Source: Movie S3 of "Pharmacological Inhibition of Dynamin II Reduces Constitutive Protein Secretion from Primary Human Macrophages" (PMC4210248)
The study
The authors treat human monocyte-derived macrophages from blood donors with small-molecule inhibitors of dynamin, a membrane-fission GTPase, and ask whether and where the drugs act on constitutive secretion of proteins, chiefly apolipoprotein E (apoE).

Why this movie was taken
It is the untreated control recording of one cell, made before the same cell was given 30 µM Dynole-34-2 (an inhibitor of dynamin's GTPase activity) and filmed again for the paired Movie S4. The macrophage was transiently transfected with apoE-GFP and cultured overnight (about 24 h). The single grey channel is GFP fluorescence, so bright signal marks apoE-GFP, including apoE-GFP-containing vesicles. One panel, live confocal imaging (Zeiss LSM 780, 63x water-immersion lens, heated stage with CO2 control). The file has 100 frames; cells were filmed for 3–5 min, but the exact frame interval is not given, and no clock or scale bar is visible in the frames seen.

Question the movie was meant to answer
How are apoE-GFP-containing vesicles distributed in a macrophage without inhibitor, and how, if at all, do they move?

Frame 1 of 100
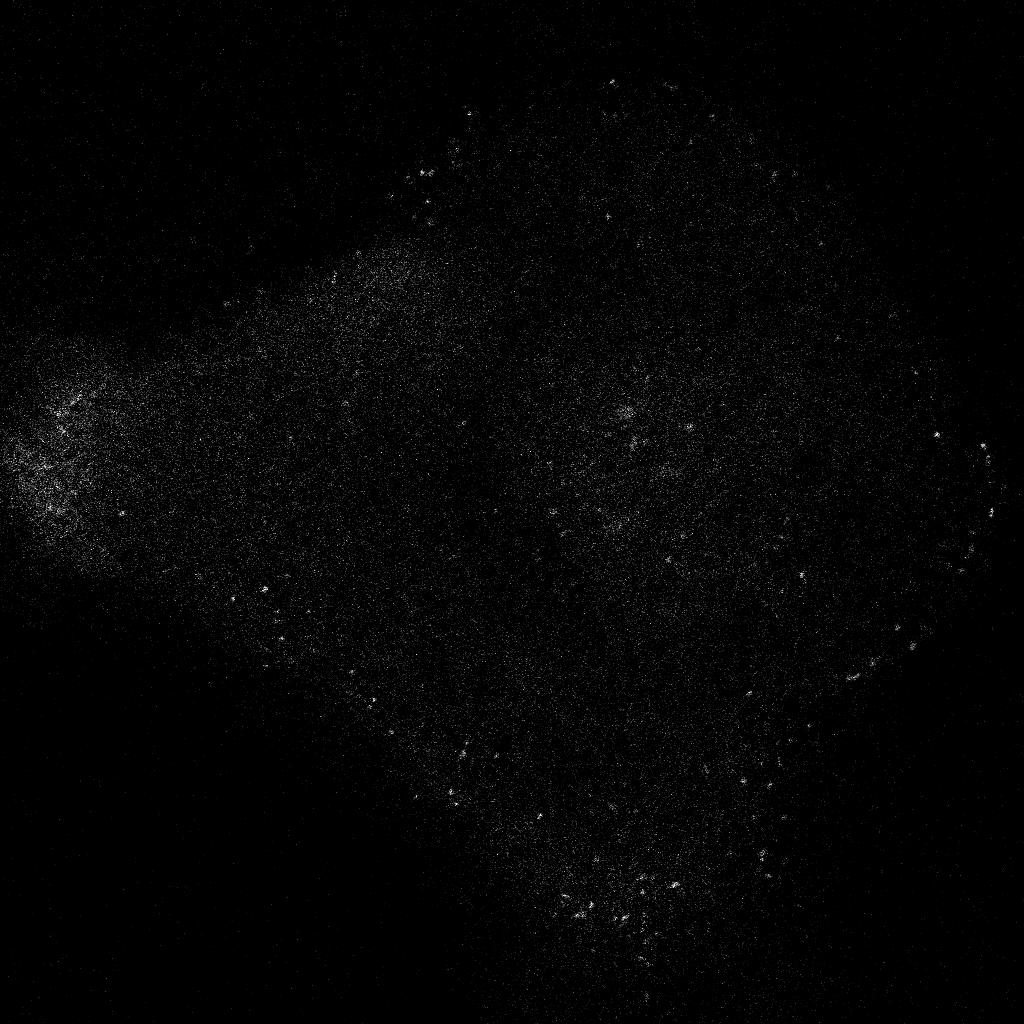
This macrophage is making apoE, a lipid-binding protein that macrophages secrete constitutively. From other work, apoE enters the ER, is glycosylated in the Golgi and leaves the trans-Golgi network in small carriers, which motors move along microtubules to the plasma membrane for fusion without a specific trigger. Macrophages can also take apoE back up or hold it at the cell surface, so an apoE-GFP spot need not be outbound. Dynamin cuts membrane necks, classically in endocytosis and, more debatably, at the Golgi. This recording sets the untreated baseline for where the carriers sit and how they travel, before the same cell receives the inhibitor.

The cell is well spread, and its apoE-GFP is already distributed out to the margins: discrete puncta line much of the edge and cluster in one broad protrusion, while fewer dot the interior. That fits vesicles having been delivered to, or retained in, the thin periphery, though a still cannot separate carriers in transit from docked, endocytosed or surface-bound apoE. Fainter, blurred patches near the cell centre may be Golgi or out-of-focus vesicles. The stronger diffuse signal at the tapered end is probably ER- or Golgi-rich thicker cytoplasm, but no organelle marker confirms this. Movement remains to be tested.

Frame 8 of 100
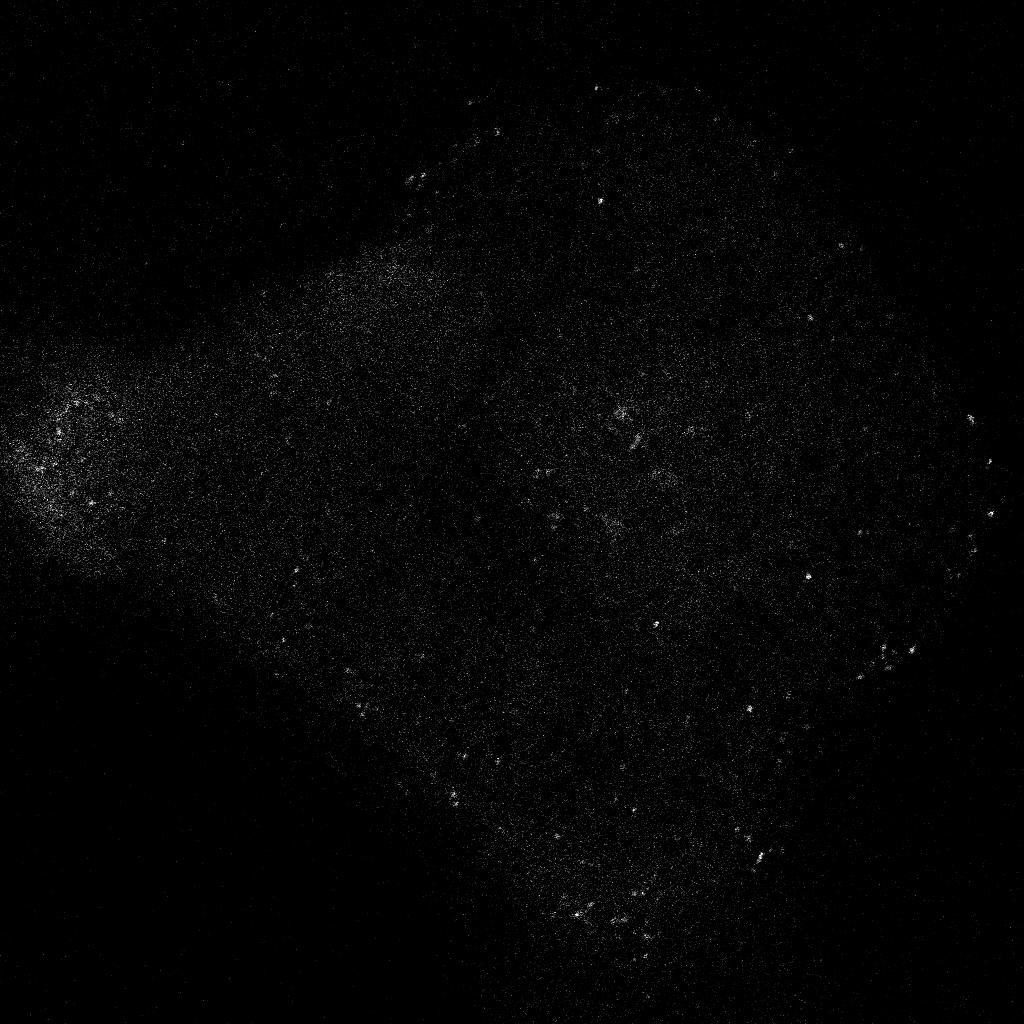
The macrophage is moving some apoE-GFP vesicles quickly over long distances while others stay nearly still. The clearest traveller, a bright punctum, runs inward from just above the broad protrusion toward the central patches, covering roughly an eighth of the field in three frames along a nearly straight path, with a shorter last step. Such a persistent run argues against diffusion and probably reflects motor transport on a microtubule, perhaps by dynein if minus ends gather near the centre. It could be an endocytic vesicle carrying recaptured apoE, or a secretory carrier making a reverse run. Bright apoE vesicles are therefore not all heading outward.

Meanwhile several edge puncta and one at the inner right only jitter in place, as if tethered, docked or surface-bound. The central patches also keep their positions, which fits a more stable compartment, either Golgi or clustered endosomes. No fusion or secretion event can be identified.

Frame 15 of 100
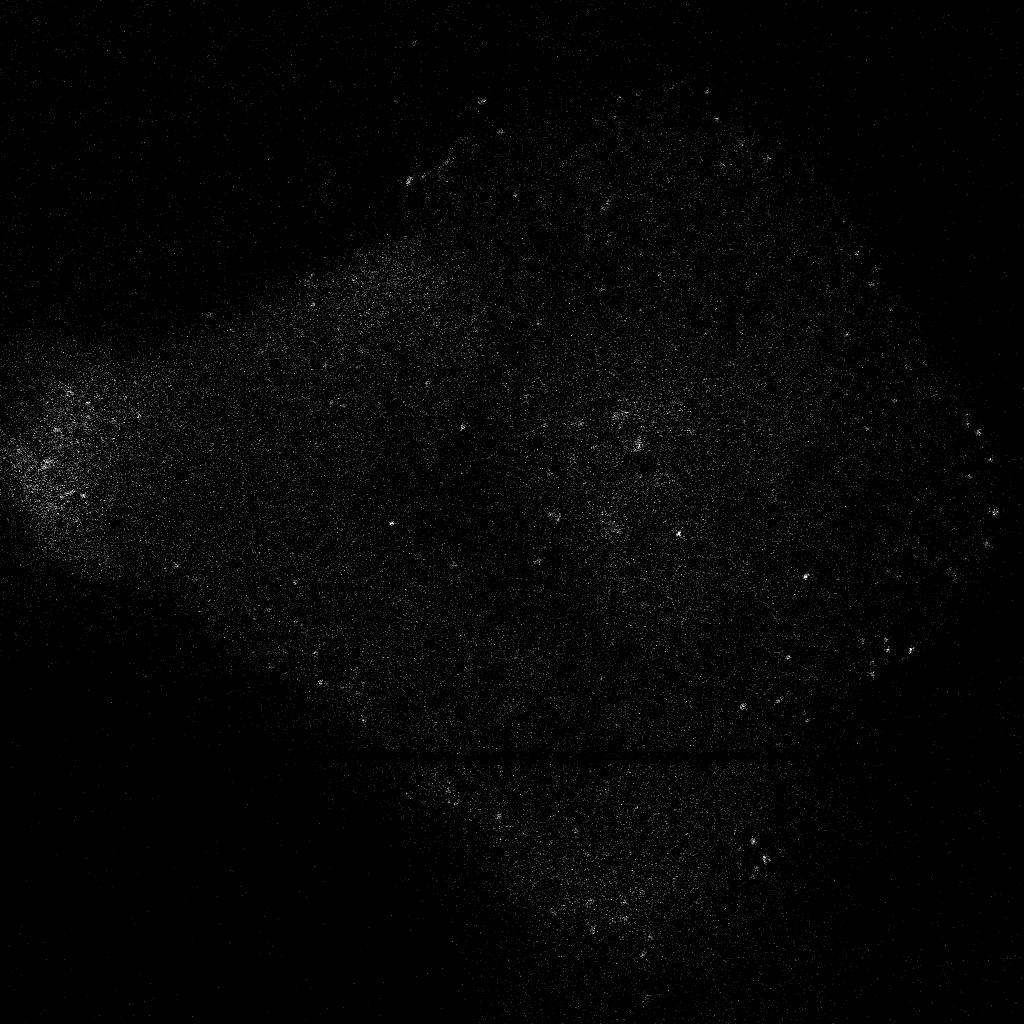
Two apoE-GFP vesicles move inward during this interval, one of them by stop-and-go transport. A punctum near the margin between the tapered end and the broad protrusion makes one large step into the cell, holds almost still for several frames, then resumes in nearly the same direction with two more long steps. A pause followed by a run along the same line probably reflects a motor stalling or detaching and re-engaging on the same microtubule track. The earlier inward traveller probably continues toward the central patches, but more slowly and with a slight turn near the end. It dims midway, so its identity across that stretch is not certain.

Both runs extend the evidence that apoE vesicles can move inward, although neither cargo's origin is known. Meanwhile the central patches and several puncta on the far side hold position. A punctum in the upper interior fades in place, but this could be defocus as easily as fusion, so secretion remains unshown.

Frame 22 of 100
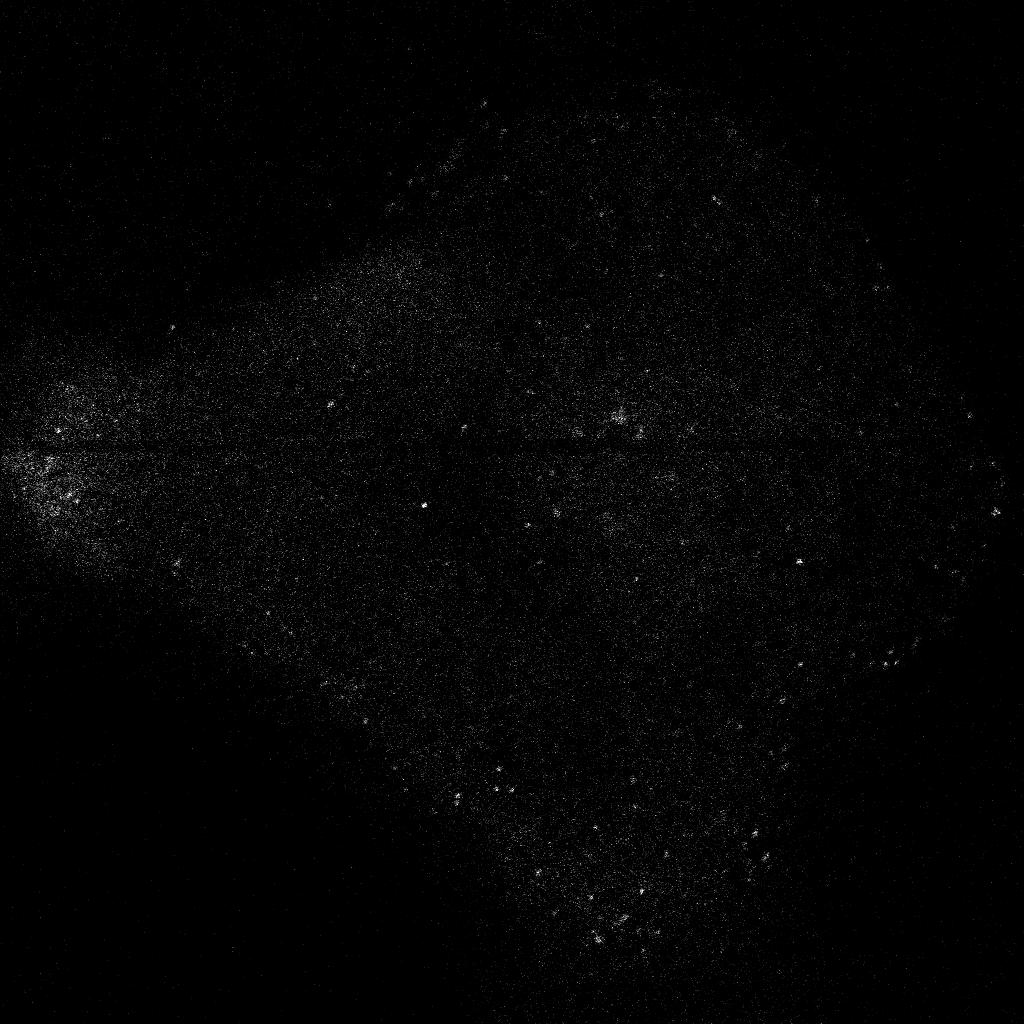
The macrophage is now parking the apoE-GFP vesicle that had been moving by stop-and-go transport. It first makes its longest advance yet, about 5% of the field within two frames along much the same line, then settles back slightly and stays at nearly the same point for the last several frames. A bright vesicle that stops while still visible has probably lost active motor pulling or been held by opposing motors or a tether, rather than having reached a target membrane.

The other inward traveller stops just below the central patches. It dims to about a third, brightens again in the next frame close to the same place, then leaves only a faint punctum there. Such flicker in place fits small movements in and out of the thin optical section, so the loss of brightness is not evidence of fusion.

The inner vesicle on the far side, almost motionless before, now wanders a short way without a lasting direction. Toward the base of the broad protrusion, a few puncta become visible close together near the margin, whether by transport or by coming into focus. Overall, long runs are intermittent among many paused vesicles, with no secretion event identifiable.

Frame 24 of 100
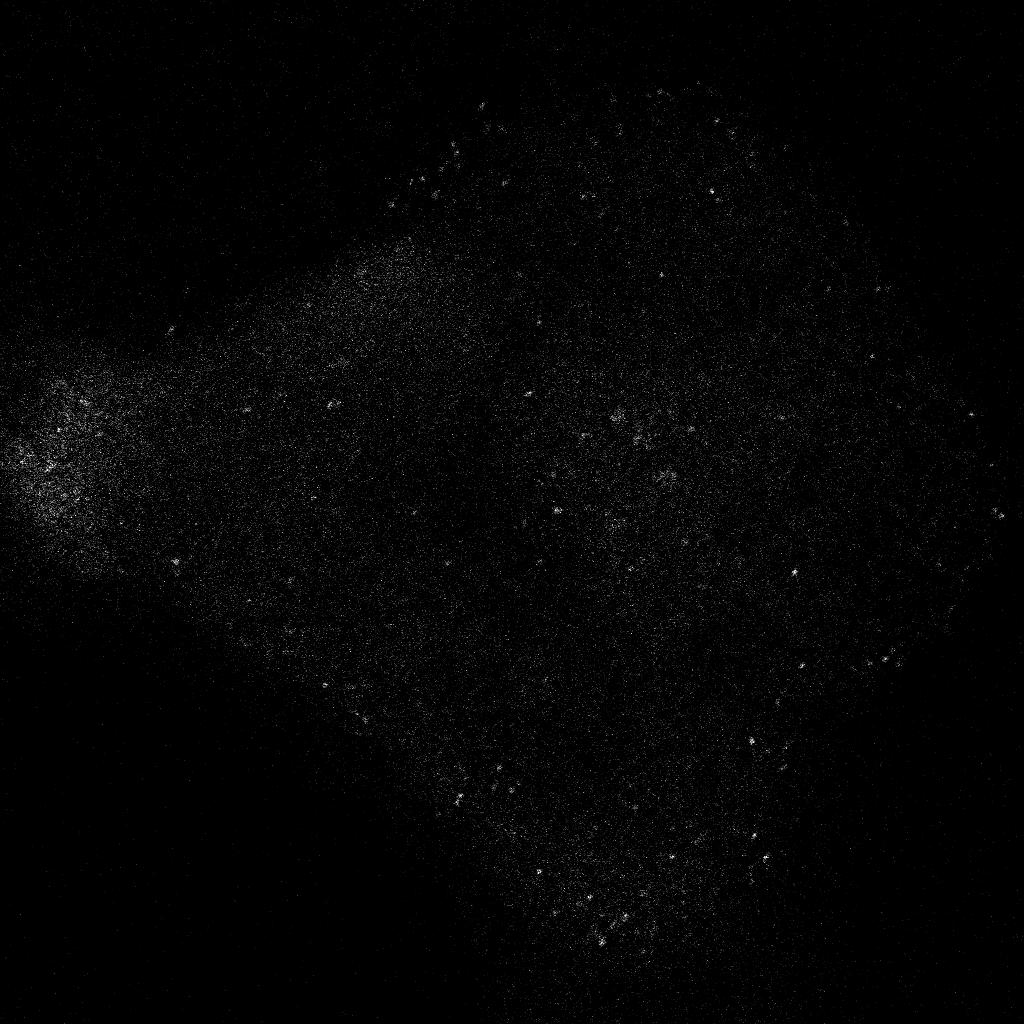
The macrophage is probably starting to move its parked apoE-GFP vesicle again, this time backwards. The vesicle holds position for one more frame; in the next, that place is empty and a fainter punctum lies a short step back along the line of its inward run. One displaced, dim spot leaves its identity uncertain, but a renewed run explains the loss at least as well as fusion, and no spreading cloud of signal appears. A punctum within the broad protrusion fades stepwise in place, which could be defocus.

Other vesicles are creeping rather than running. Near the base of the protrusion, on its far side, a punctum takes two short, similar steps toward the margin, brightening as it goes. This could be slow outward transport, perhaps kinesin- or actin-based, but two steps cannot exclude constrained diffusion. The inner far-side vesicle shifts slightly in the last frame. Most edge puncta and the central patches hold position, so short, local movements dominate this interval.

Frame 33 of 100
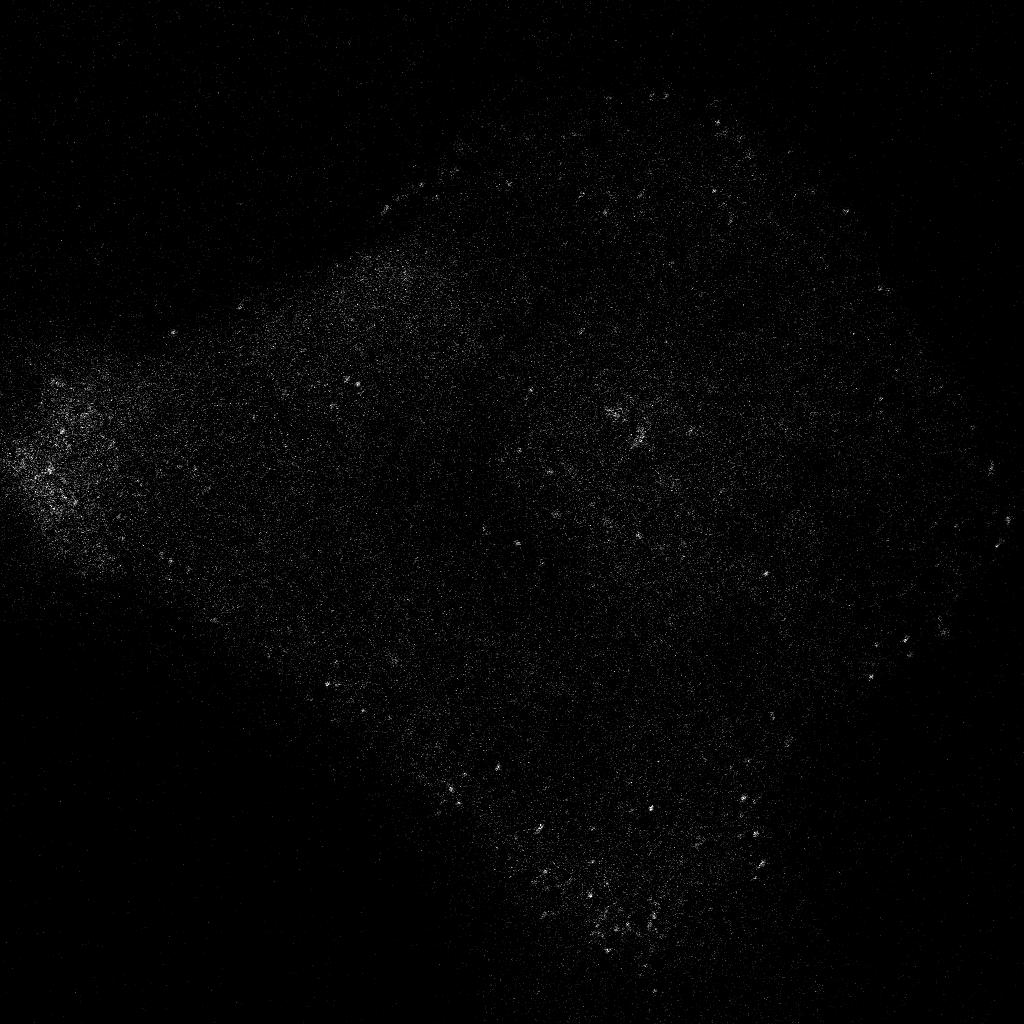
The macrophage is sending its stop-and-go apoE-GFP vesicle back the way it came. A punctum probably identical to it makes three outward steps in the next three frames, the first two long, brightening again as it goes and closely retracing the earlier inward path toward the margin near the tapered end before it is lost. Retracing the same line fits one microtubule used in both directions by opposing motors, probably dynein and kinesin. Its earlier stop was therefore a pause, neither delivery nor fusion, and inward travel alone does not mark a vesicle as endocytic.

Another vesicle moves out along the far side of the broad protrusion. What is probably the creeping punctum from its base makes three progressively shorter steps toward the tip, holds for several frames, then shifts only locally. Five steps in much the same direction make constrained diffusion unlikely and favour motor transport that ended in a pause or tethering short of the tip.

The inner far-side vesicle holds for much of the interval, then creeps inward, so traffic goes both ways at once. Two central patches persist while the third fades, through remodelling or a focus shift. No fusion is identifiable.

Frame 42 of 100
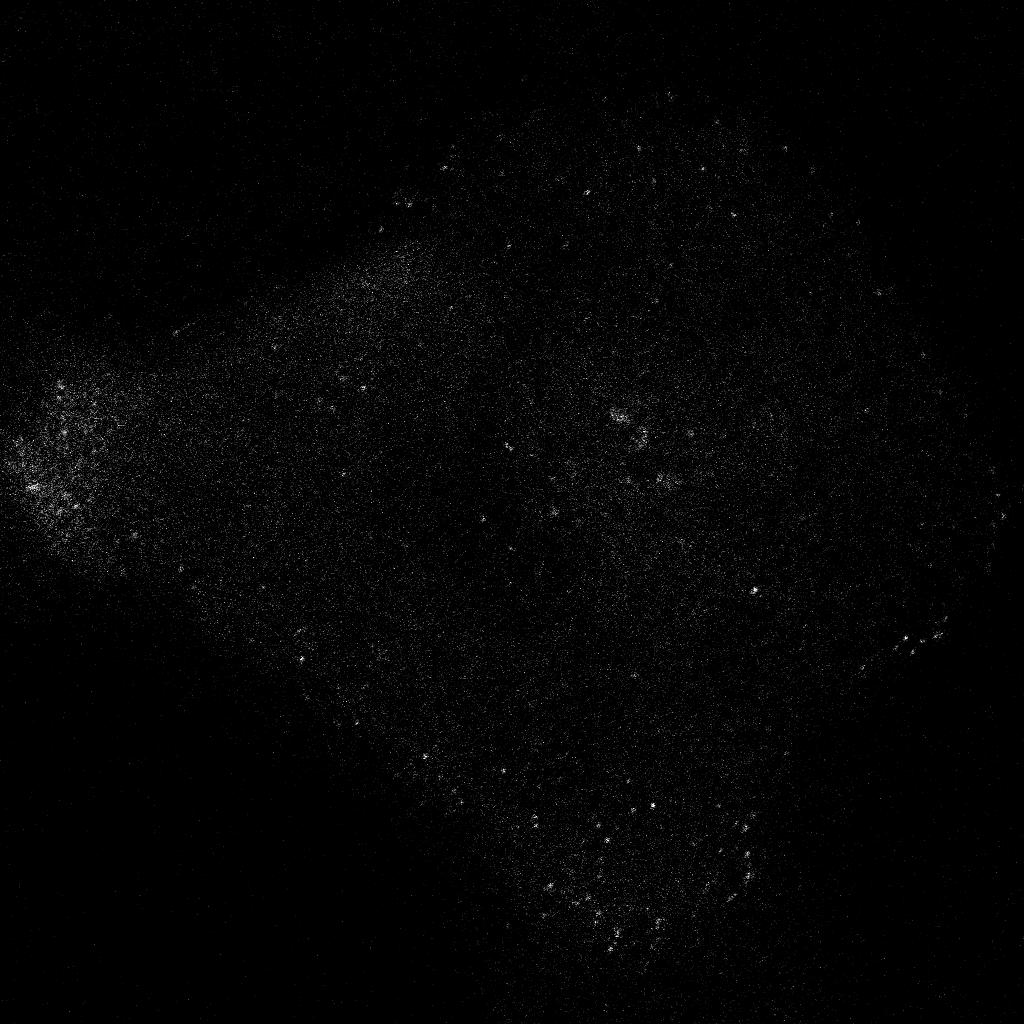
The macrophage is walking one apoE-GFP vesicle along its edge rather than toward or away from it. A punctum on the margin between the tapered end and the broad protrusion holds still for most of the interval, then makes two steps toward the tapered end and stops again, while another margin punctum, further toward the protrusion, stays fixed. Whole-cell or stage drift therefore cannot explain the movement. Transport along margin-parallel microtubules or cortical actin is plausible, as is local movement of the membrane holding it.

The inner far-side vesicle takes one clear inward step, slips back by more than half of it over the next frames, then parks, probably because its motor detached, opposing motors balanced or it became tethered. A bright punctum within the protrusion barely moves throughout. Along the far margin and the protrusion's far side, several vesicles shift and line up, too close together to follow individually.

The third central patch is visible again at about its former place, so its earlier fading was more likely a focus change than loss. No fusion is identifiable.

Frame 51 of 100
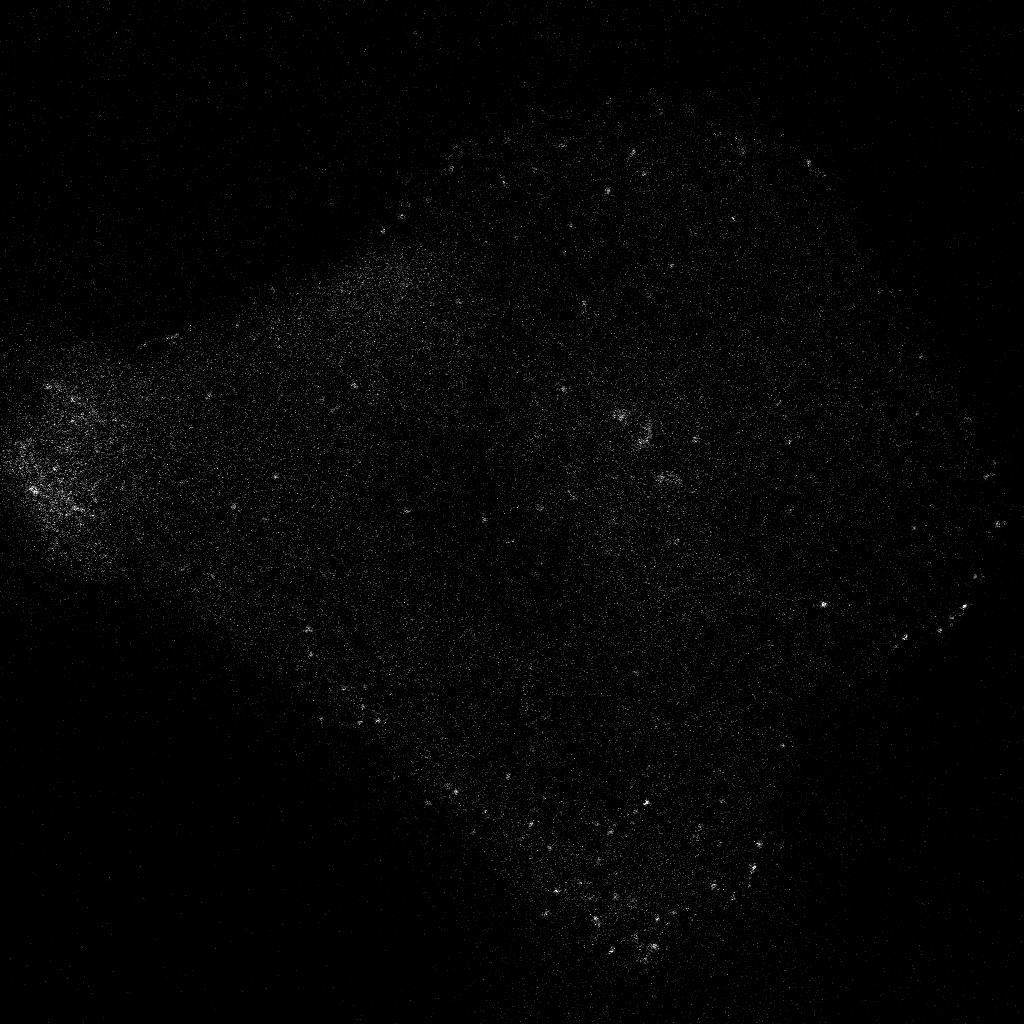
The macrophage is reversing its inner far-side apoE-GFP vesicle. The vesicle, which had crept inward and parked, stays put at first, steps outward, slips back a little, then makes a longer run toward the far margin. Its pause was therefore temporary. Opposing motors on the same cargo, probably dynein and kinesin, could explain this, as could a switch between tracks. In reconstituted vesicles carrying both motors, a tug-of-war during pauses can end in reversal without any added regulator [PMC10662051]. The vesicle also dims during the pause and recovers at about the same place, showing that fading need not mean fusion.

The margin walker, by contrast, stays parked. It creeps less than 1% of the field toward the tapered end and then jitters, so its earlier movement was a short burst rather than steady transport. A neighbour further toward the protrusion also stays fixed, again arguing against drift. The central patches and the bright vesicle in the protrusion stay nearly still. No fusion is identifiable.

